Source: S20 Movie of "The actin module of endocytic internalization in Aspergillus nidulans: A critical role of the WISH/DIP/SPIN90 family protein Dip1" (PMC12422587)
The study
The authors image the actin cytoskeleton in living hyphae of the filamentous fungus Aspergillus nidulans, and remove individual endocytic and actin-regulating proteins to test what each does.

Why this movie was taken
It belongs to the analysis of cells lacking Srv2/CAP (srv2Δ), a protein known to speed the disassembly of actin filaments. The cell expresses Lifeact-GFP, which labels F-actin. Contrast appears inverted, so dark means more F-actin. One panel shows one cell, with the apex to the right and the base to the left. In this organism Lifeact labels cortical endocytic actin patches (seen as spots) and linear F-actin structures; the on-screen label uses 'worms', the authors' term for elongated pieces of F-actin. It is an x,y,t series at 0.5 frames per second (one frame every 2 s), 99 frames, with the clock running from 00:00 to 03:16. The on-screen label says sec.msec, but the caption's min:sec fits the frame rate. No scale bar is given.

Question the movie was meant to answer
In a cell without Srv2, how do the F-actin spots and elongated structures behave over time, where do the elongated structures arise, and do they change position or length?

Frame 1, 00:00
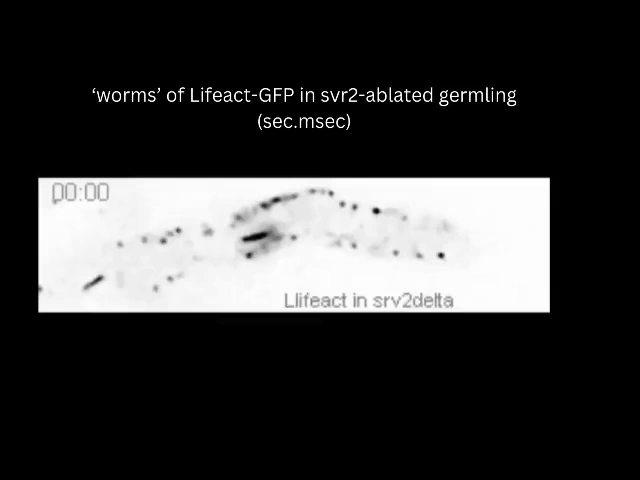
This germling is a tip-growing tube in which membrane delivered by exocytosis at the apex is normally retrieved just behind it by endocytosis. At each endocytic site, Arp2/3 nucleates a branched actin network that helps pull the membrane inward. In wild-type fungi such a patch typically lasts only tens of seconds, because cofilin and its partners dismantle the network and return monomers for the next one. Srv2/CAP works on that recycling arm: in other systems it helps cofilin sever filaments and recharges ADP-actin with ATP. The movie asks what F-actin does when this step is missing.

At the start, the mutant still assembles cortical patches: Lifeact-positive spots line both flanks from near the tip back toward the base, while the extreme apex is only faintly labelled. Alongside them, the cell already holds two elongated F-actin structures, a thick, strongly labelled one mid-cell and a thinner one near the base. Both lie roughly along the hypha rather than across it, which argues against a septal actin ring. The mid-cell one sits in a diffuse Lifeact haze, perhaps out-of-focus F-actin, close to a cortical spot. They may be filaments that escaped disassembly and bundled, but one frame cannot show where they arose or whether they move.

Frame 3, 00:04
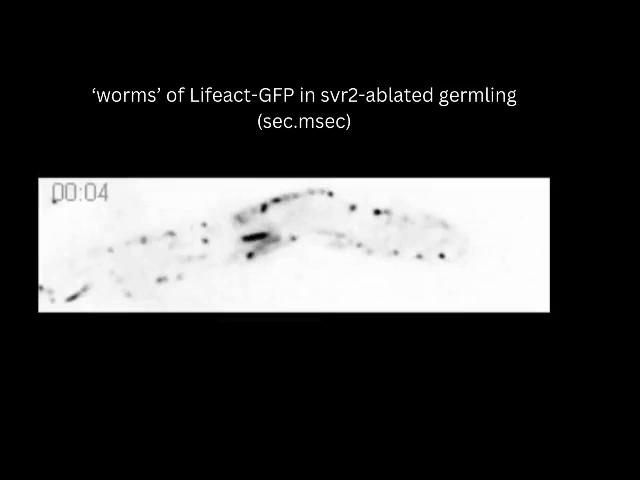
The basal elongated structure is mobile: within 4 s it travels toward the base by nearly its own length, roughly along its long axis, and stays about as long. The mid-cell structure and the patches nearest the apex hold position, so the whole cell did not drift. Motor-driven transport, propulsion by polymerisation, or local cytoplasmic flow could move it. Treadmilling would need loss from the rear to match growth at the front, perhaps harder without Srv2. Midway, its signal is concentrated at the apex-facing, trailing end and is then more even again, which may be tilt through focus rather than turnover.

The mid-cell structure looks briefly longer, then returns to its former length, so it shows no net growth. Strong patches near the tip persist, as expected over so short a time even in wild type, whereas the more basal patches fade, shift and appear within seconds. Some F-actin is therefore still dynamic without Srv2, though motion through focus could contribute.

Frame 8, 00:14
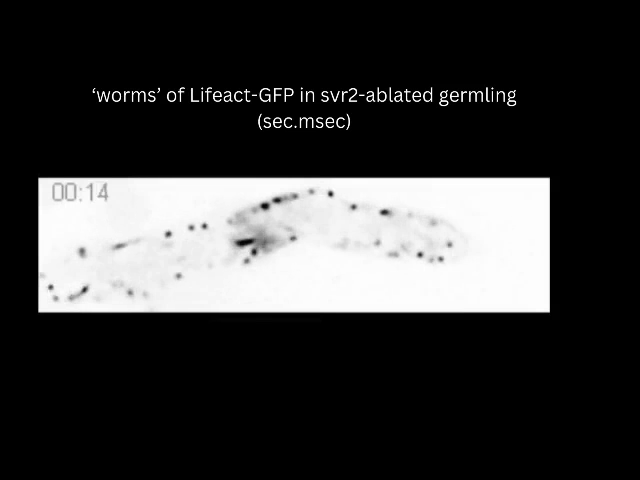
The elongated F-actin structures in this cell now change position, length and number. The thick mid-cell one holds still until about 00:08, then shifts toward the base by roughly a quarter of its length. By 00:14 its apex-facing end is lost, leaving it about a third shorter, while diffuse Lifeact signal deepens where that end had been. It may be shedding filaments or disassembling there, or that end may have tilted out of focus. The basal structure's run has stopped: it stays near the same place and bends, so its transport was not sustained.

A third, thin one emerges at about 00:06 along a basal flank, beside cortical patches. It strengthens to 00:10–00:12, then fades. It may have grown from a patch, but filaments entering focus would look similar.

Faint lines also lie beneath the subapical cortex, on one flank until about 00:08 and on the other at 00:10–00:12, where the line ends at a patch. These may be actin cables, which in A. nidulans elongate from the tip and shrink at about 0.6 µm/s (PMC4860496), so not every linear structure here need come from a patch.

The spot beside the mid-cell structure becomes two, by division or new assembly, while several patches on the mid-cell flank persist.

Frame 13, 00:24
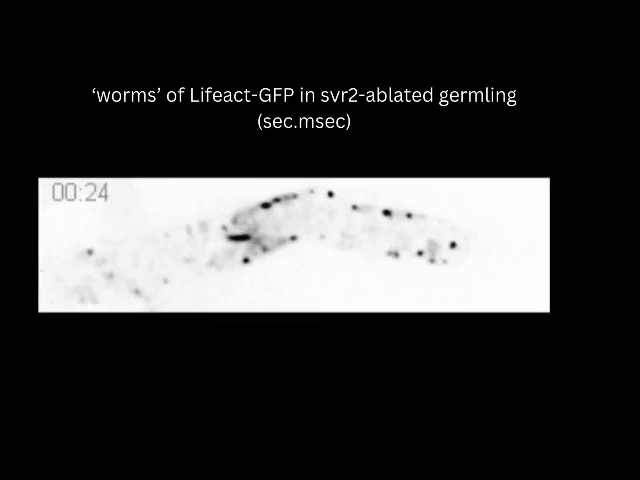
The thick mid-cell F-actin structure regains roughly its former length by 00:16, then stays nearly constant. Recovery that fast weakens my earlier reading of shedding or disassembly; tilt through focus now fits better. It behaves as a stable, fairly rigid rod, probably a bundle: it shifts slightly toward the base and pivots between 00:20 and 00:24, while the diffuse Lifeact signal beside it thins. It could be pushed or pulled at one end, but no motor or growing end can be identified.

Of the two spots beside it, the inner one fades and the cortical one strengthens.

Basally, both thinner elongated structures and the flank patches fade, leaving faint streaks, although one short bar sharpens again at 00:20 before it too is lost. Local disassembly is possible, but loss across the whole basal region, while the mid-cell and tip stay sharp, suggests that the base is leaving focus.

At 00:16 a faint line follows the apical rim for about one frame, perhaps a cable at the tip. Nearer the apex, patches still assemble without Srv2: one builds on the subapical flank from 00:18, and another strengthens abruptly near the tip by 00:24. Several mid-cell flank patches persist throughout. Slow disassembly could explain that, but so could repeated assembly at one site; in yeast, losing Srv2 does not strongly change patch dynamics (PMC5014199).

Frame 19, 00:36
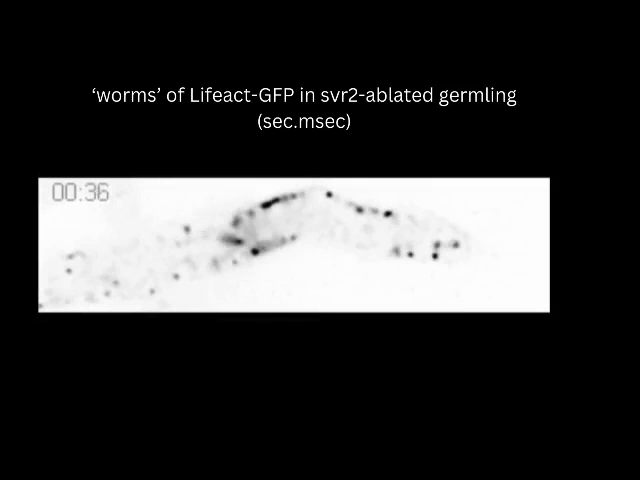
The cell now gives a hint of where its elongated F-actin arises. On a basal flank, a spot present until 00:26 is replaced by 00:28 with a thin arc reaching baseward from the same place. The arc persists and is displaced toward the base by 00:36. Filaments may have peeled from an endocytic patch, although an arc tilting into focus could look the same. A second basal structure curves around 00:28 and is nearly gone by 00:30. Patches then return basally, supporting my earlier focus explanation, though new assembly could contribute.

The mid-cell structure weakens, then pivots. From about 00:28 to 00:34 a streak links its apex-facing end to the adjacent flank; by 00:36 the structure is about a third shorter, fainter and detached, so "stable rod" was too strong. Severing or tilt could explain this. The neighbouring strong patch vanishes as another appears apexward: a jump or replacement.

Near the tip, a strong patch collapses within 2 s after 00:28 and others intensify from 00:32, so patch turnover can still be fast without Srv2, while several mid-cell patches endure.

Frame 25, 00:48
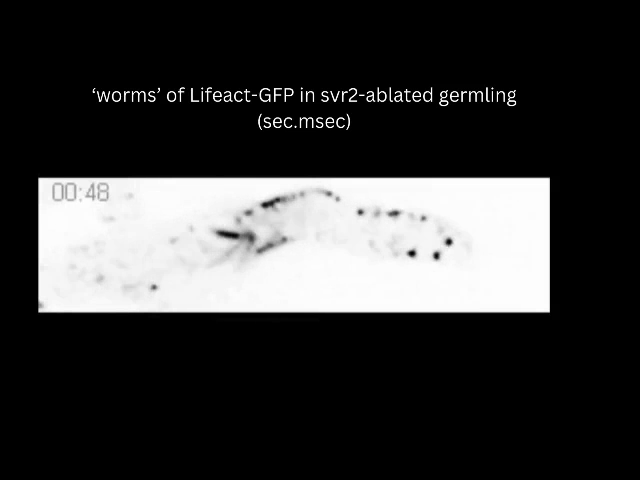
The mid-cell F-actin now looks less like a single rod and more like part of a larger filament array. Its thick structure regains length and signal by 00:40, blurs at 00:42, then sharpens again. Such rapid reversals favour tilt through focus over the severing I suggested, since a cut bundle would have to rebuild within seconds.

From 00:38 a smaller Lifeact-positive body builds at its apex-facing end. By 00:48 this body hooks toward the nearby flank, nearly touching the thick structure. From 00:44, faint streaks fan baseward from this junction. They could be thin cables sharing a patch-rich origin, but basal patches fade at the same time, so the focal plane may simply have reached filaments already there.

The strong flank patch beside them weakens as its row becomes a short line, possibly patches linking up. A basal patch flares at 00:40 and is gone by 00:44, while three strong patches behind the apex persist, so turnover remains uneven without Srv2.

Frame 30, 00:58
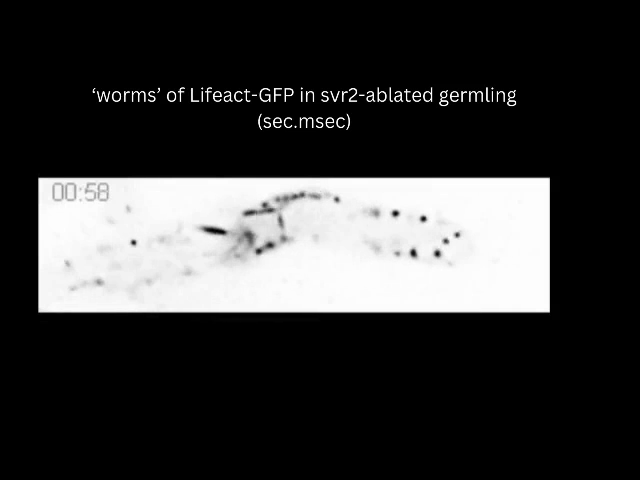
The cell now gives its clearest evidence that elongated F-actin arises at a patch-rich cortex. At 00:50 a short spur points inward from the dense mid-cell patch row. It lengthens by 00:52 and branches by 00:54 into an inward arm and a baseward arm. By 00:56 the inward arm reaches faintly toward the opposite flank; by 00:58 the baseward arm forms a line beneath the cortex, continuous with a more basal patch. This stepwise extension suggests filaments growing or peeling from the patch row and linking. A formin probably makes such linear actin, even where it starts beside Arp2/3 patches: the study's movie S29 reports no worms or cables once the formin mutant sepA1 is shifted to 37 °C. Existing filaments swinging into focus remain possible, and the crosswise strand could instead be early septal actin.

The thick rod parts from its apexward neighbour at 00:50–00:52 and slides baseward at similar length, so they were separable structures. The neighbour condenses, then becomes diffuse by 00:58, while its fan persists, weakening.

Near the tip, one strong patch gives way to two smaller ones by 00:58, by splitting or replacement.

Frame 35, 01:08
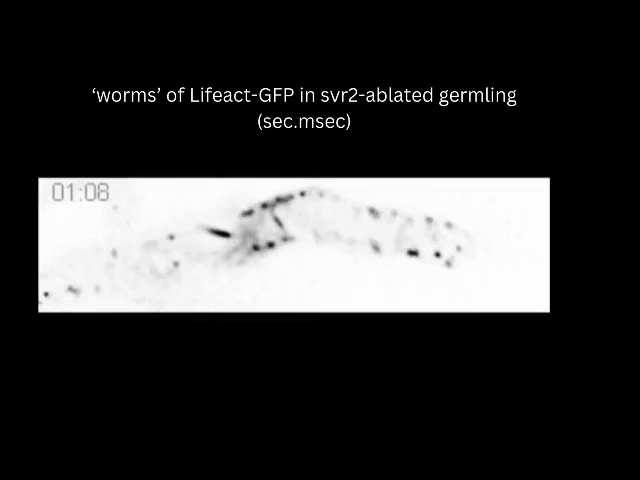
The F-actin strand spanning the mid-cell now behaves like a durable tether between the two patch-rich flanks. It persists throughout, touching a cortical patch on one flank while its other end shifts baseward along the dense patch row, so it becomes increasingly oblique. A septal ring seen edge-on should stay roughly transverse, so this tilt weakens that alternative. Its denser middle segment suggests uneven bundling, and slow disassembly without Srv2 could help it survive.

The baseward arm joins the cortical row by 01:00. By 01:04 its basal part is a separate, shorter piece, perhaps severed or partly out of focus. The thick rod stays nearly in place with similar length, while its neighbour dissolves into haze with faint streaks.

Patch turnover remains uneven: a strong basal patch disappears between 01:02 and 01:04 and subapical patches fade on one flank. On the other, a strengthening patch meets its long-lived neighbour at 01:06, forming a short bar that may be two closely apposed patches rather than a new worm.

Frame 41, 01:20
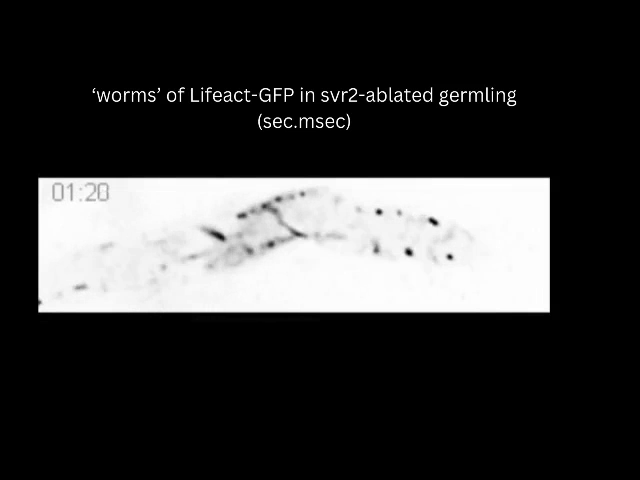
The mid-cell F-actin strand appears to be fed from a cortical patch, a second suggestive link between patches and elongated actin here. The patch anchoring it on the dense row intensifies from 01:12 and is heavy at 01:14–01:18. It then weakens by 01:20 as the strand beside it thickens and becomes more continuous. Meanwhile the strand's denser segment, almost stationary at first, creeps and then shifts quickly after 01:18 to the opposite flank, where the strand bends apexward and runs on as a thin subcortical line. Filament addition at the patch end, pushing older actin outward, would explain this; sliding by myosin or tilt into focus would look similar.

On the other side of the rod, a thin cable extends baseward out of the fan from 01:10, and by 01:18 its baseward end has condensed into a tapered streak. A second elongated piece is thus leaving the mid-cell array, by growth, sliding or entry into focus.

The thick rod persists, pivoting and ending slightly shorter. Two short-lived bars form basally. One, near the base, appears from two spots by 01:10, pivots toward the long axis and fades by 01:20; the other appears at 01:14 where spots had been and is faint by 01:20.

Near the tip, two patches on one flank strengthen by 01:14–01:16. On the other, the short bar resolves to a single patch by 01:18, supporting apposed patches rather than a worm.

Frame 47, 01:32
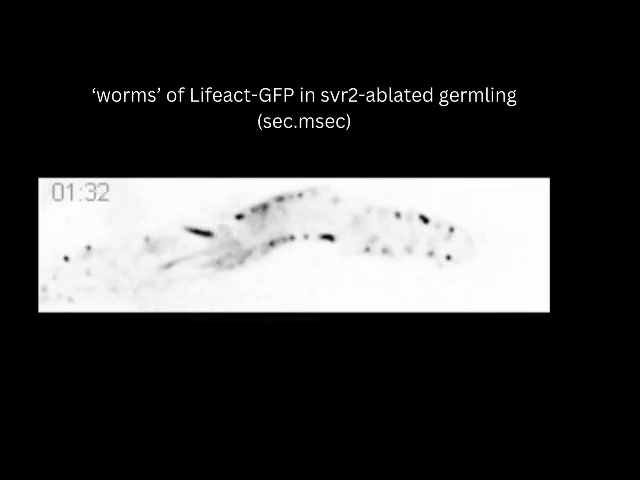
The F-actin strand breaks its link to the patch-rich cortex and withdraws to the opposite flank, so worms anchored at patches can apparently be released. It straightens by 01:22–01:24, perhaps under tension, and its patch end detaches between 01:24 and 01:26. By 01:28 only a short hook remains, and by 01:30 the crossing is clear. Meanwhile a strong Lifeact focus appears apexward along that flank, where the subcortical line had led, and becomes a short thick bar by 01:32. The strand was probably reeled in and compacted, perhaps by myosin, though disassembly or tilt plus separate assembly could look alike. Because withdrawal continues after release, addition at the patch cannot be the sole drive I proposed.

The cable that left the fan slides baseward as the strand withdraws the other way. Its dense end moves roughly a rod length by 01:32, while a thin tail still reaches back to the fan, so the visible cable lengthens. Opposite motions at the same time argue against a shift of the whole cell.

The anchoring patch survives and forms a faint inward tuft, possibly a new spur. The thick rod dims to about half its length at 01:24, probably by tilt, then regains it and slides baseward by 01:32.

One strong subapical patch is lost by 01:28 while its opposite neighbour persists; new patches appear nearer the apex and basally, so assembly continues without Srv2.

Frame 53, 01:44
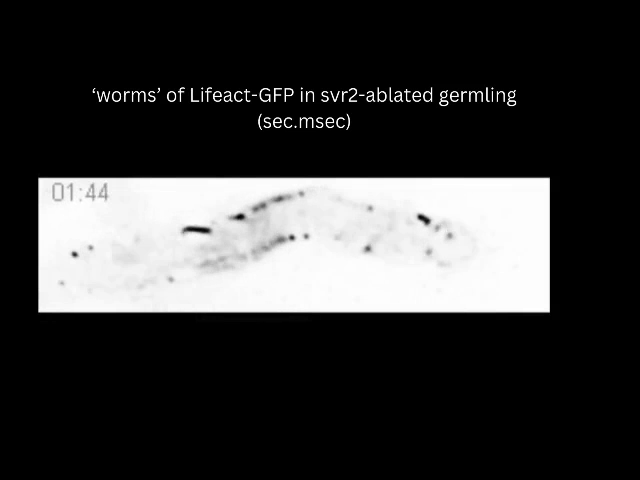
The mutant can still clear released F-actin pieces quickly. The short thick bar into which the strand seemed to compact shrinks by 01:34, fades with a wispy edge by 01:36 and is only a smudge by 01:38. The adjacent flank patches stay sharp, so a general focus shift is unlikely; it probably disassembled, or moved inward out of focus. The cable that had slid baseward from the fan blurs over the same seconds and is barely visible by 01:38. Cofilin and other partners may suffice for some structures without Srv2.

The thick rod behaves oppositely: it rocks back and forth almost in place, at similar length and signal. That suggests passive jostling of a stable bundle rather than directed transport, perhaps because tight bundling protects it from severing.

The inward tuft I called a possible spur collapses by 01:34, so it did not become a worm. Instead, the strong patch at the basal end of that row extends a short baseward point by 01:42–01:44, possibly new elongation. The basal fan gradually thins.

Several tip patches are lost between 01:36 and 01:42, while one strong subapical patch persists.

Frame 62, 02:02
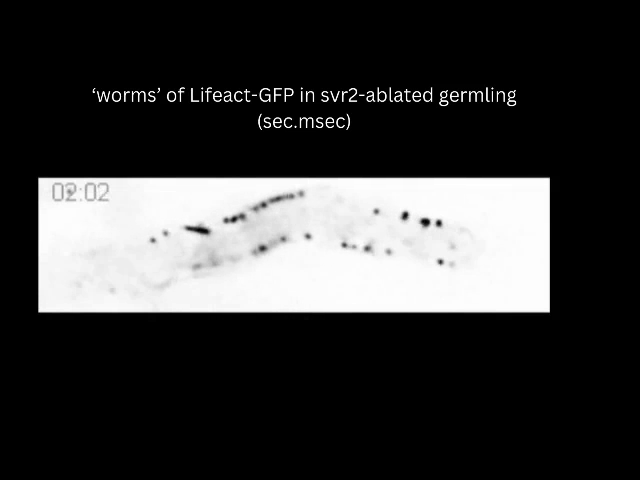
The cell again makes a very brief elongated F-actin piece, this time at the growing tip. A single apical patch present at 01:52 has given way by 01:56 to a short bar with a fainter spot at its base. By 01:58 the piece lies at the apical rim, nearer the apex and much weaker, and by 02:00 only a faint spot remains, while sharp neighbouring patches argue against general defocus. Filaments may have grown or peeled from the patch, or this may be part of an apical cable, since A. nidulans cables start at the hyphal tip (PMC4860496). Either way, linear actin can still be lost within seconds without Srv2; a swing through focus remains possible.

Mid-cell, a faint arc extends apexward from the dense patch row at 01:50–01:52 and is gone by 01:56. The opposite fan sharpens into a thin line toward a basal patch, then both fade, leaving a curved streak. The thick rod stays in place but tapers, perhaps tilting or thinning.

The baseward point I called possible elongation resolves into separate patches, so it was probably clustered patches. Likewise, the strong subapical patch resolves into two at 01:52, which nearly merge again by 02:00. Patches also accumulate along both subapical flanks, so endocytic actin assembly continues.

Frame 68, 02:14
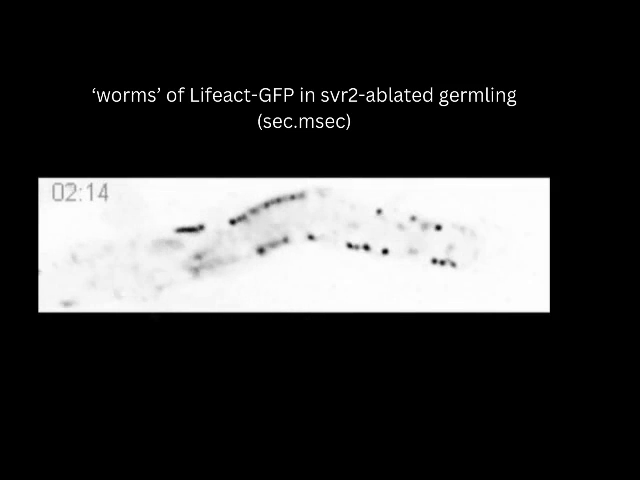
The thick F-actin structure proves flexible as well as durable. It kinks by 02:06, stays bent through 02:10, then straightens between 02:12 and 02:14 while moving baseward and regaining full length and signal. This favours bending through focus over the thinning I suggested. It may be a loosely crosslinked bundle, or two short bundles joined at the kink. The final net shift needs more than jostling: flow or a motor could pull it.

On the opposite flank, the fan resolves by 02:08–02:12 into two foci, each with a faint baseward-to-apexward streak, and the streaks converge apexward. Cables may be linking patches, or existing ones entering focus.

Near the apex, a thin line runs tipward from a small spot at 02:06 and is gone by 02:08. It could be a very short-lived worm or a fast-moving patch, so it only weakly supports patch origin. The two strongest subapical patches on one flank fade by 02:14, whereas three close-spaced patches assemble opposite. Even persistent patches can therefore eventually be lost without Srv2.

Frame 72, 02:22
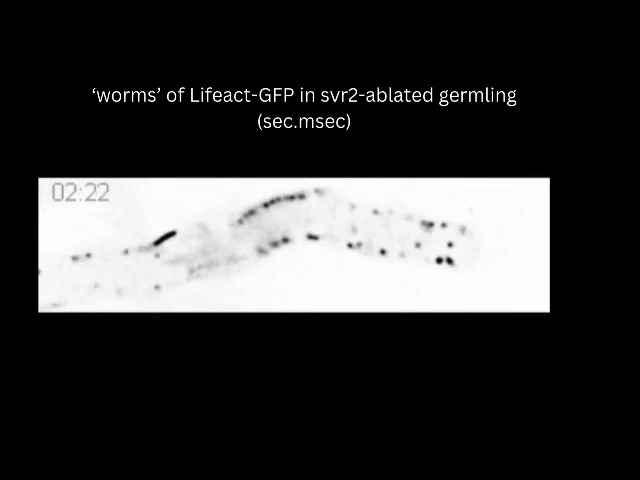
The thick F-actin rod moves baseward again while keeping its length, so it travels as a preassembled bundle rather than growing. It steps at 02:16, almost stalls, then moves again by 02:22, pivoting until it lies obliquely, in line with the more basal flank. A faint line then extends from its leading end toward basal cortical patches. This could be a cable guiding or pulling the rod, probably with myosin, or filaments only now in focus.

The small focus at its apexward end stays behind from 02:16 and is gone by 02:22. The "full length" I reported at 02:14 therefore probably included a separate patch, though a shed fragment is possible.

The opposite fan briefly forms a thin line from its basal focus at 02:16, then blurs without becoming a discrete worm. The basal end patch of the dense row fades after 02:18, while its neighbours persist. Near the tip, three close patches become two stronger ones, and another appears closer to the apex by 02:20, so patch assembly continues without Srv2.

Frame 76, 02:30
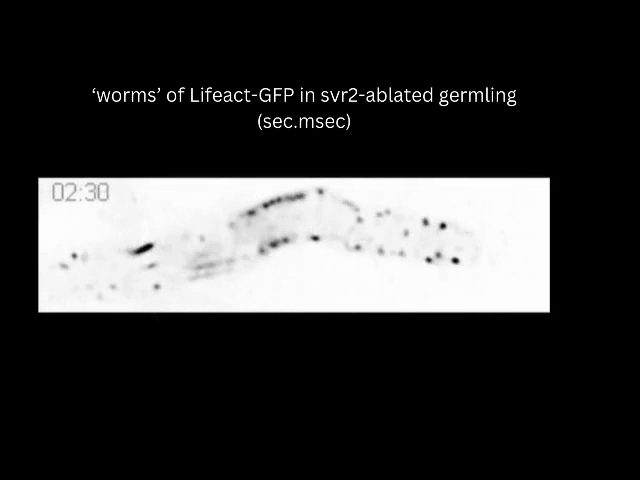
The thick F-actin rod is probably being carried by something larger than itself. It moves baseward by nearly its own length, mostly between 02:22 and 02:26, then almost stalls. A faint streak beside it makes the same run and the same pause, condensing into a short oblique piece by 02:28, while a cortical patch below stays fixed. Such matched motion favours cytoplasmic flow or a shared actin network moving both, and weakens my idea of a cable or motor acting on the rod alone. The line ahead of the rod fades to a stub; the rod ends slightly shorter and tapered there, perhaps tilted or trimmed.

A strong patch heads one thin fan filament at 02:24–02:26; once it is lost, three parallel streaks remain by 02:30, suggesting cables can outlast a patch. A change of focus could also reveal them.

Behind the tip, a thin cortical arc ending at a patch appears at 02:30, possibly a new worm. One strong subapical patch fades by 02:26 and a strong one is back there by 02:30, so local reassembly probably continues.

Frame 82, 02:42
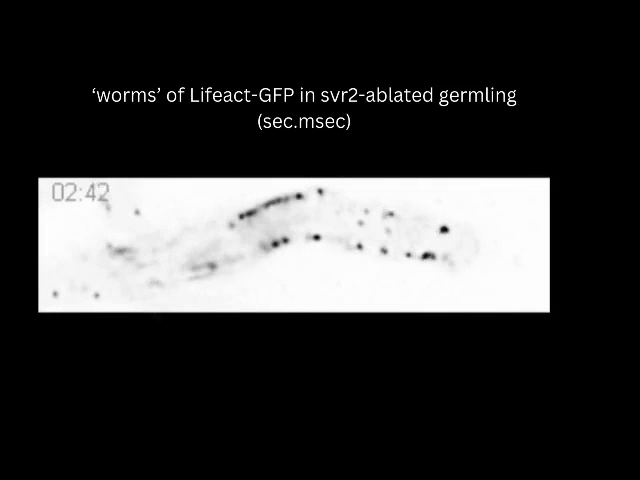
The thick F-actin rod, the cell's most durable worm, largely loses its sharp Lifeact signal within about 10 s. Its baseward end dims first by 02:32, its apexward end stays strong until 02:34, and a diffuse smudge remains by 02:42. The fading rod keeps travelling: what remains lies about three-quarters of a rod length farther baseward by 02:38–02:42. Progressive disassembly or unbundling could explain this, but blurring from the leading end also fits a rod tilting out of focus as it travels. Its companion streak blurs too, while some basal spots stay sharp, so neither reading is excluded. The mid-cell patch rows remain in place, and the fan persists until 02:40, then looks hooked.

The cortical arc behind the tip is gone by 02:34 as its end patch briefly strengthens: a transient worm at most, possibly retracting into the patch.

Nearer the apex, a strong patch is lost by 02:36. Patches on both flanks then form short bars by 02:40 that are more compact by 02:42. A small satellite precedes one bar at 02:38, favouring patches meeting over filament growth.

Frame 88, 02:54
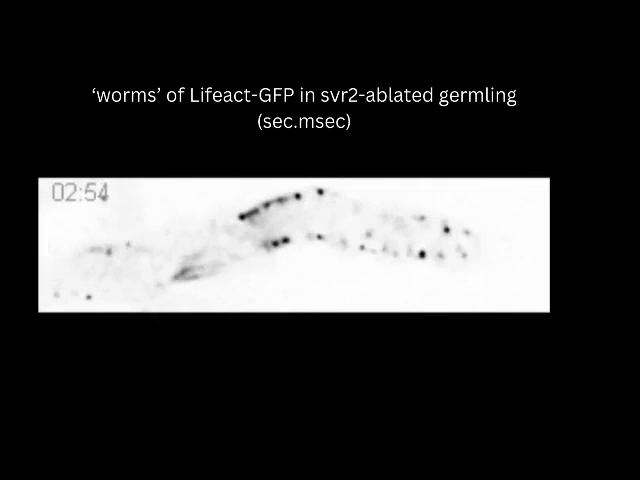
A basal cortical patch joins with a short worm for only a few seconds, showing how briefly the two can be associated. The patch appears at 02:44 and peaks by 02:46 with a thin tail pointing baseward. The tail lies apexward by 02:48, only a hooked arc remains at 02:50, and by 02:52 both are essentially gone. Filaments may have peeled from the patch and pivoted about it. However, the thick rod's faint remnant was moving apexward in similar steps, so the tail could be that fragment passing or being caught. This reversal of its baseward drift suggests flow or jostling rather than one-way transport.

The fan's parallel streaks extend baseward by 02:46, then gather into a wedge with a dense baseward end by 02:54, probably cables bundling or being pulled together, though tilt could contribute.

Near the tip, a bar separates into two patches at 02:46 and becomes one by 02:52, again favouring apposed patches over a worm. Small new patches appear closer to the apex, while the mid-cell rows endure.

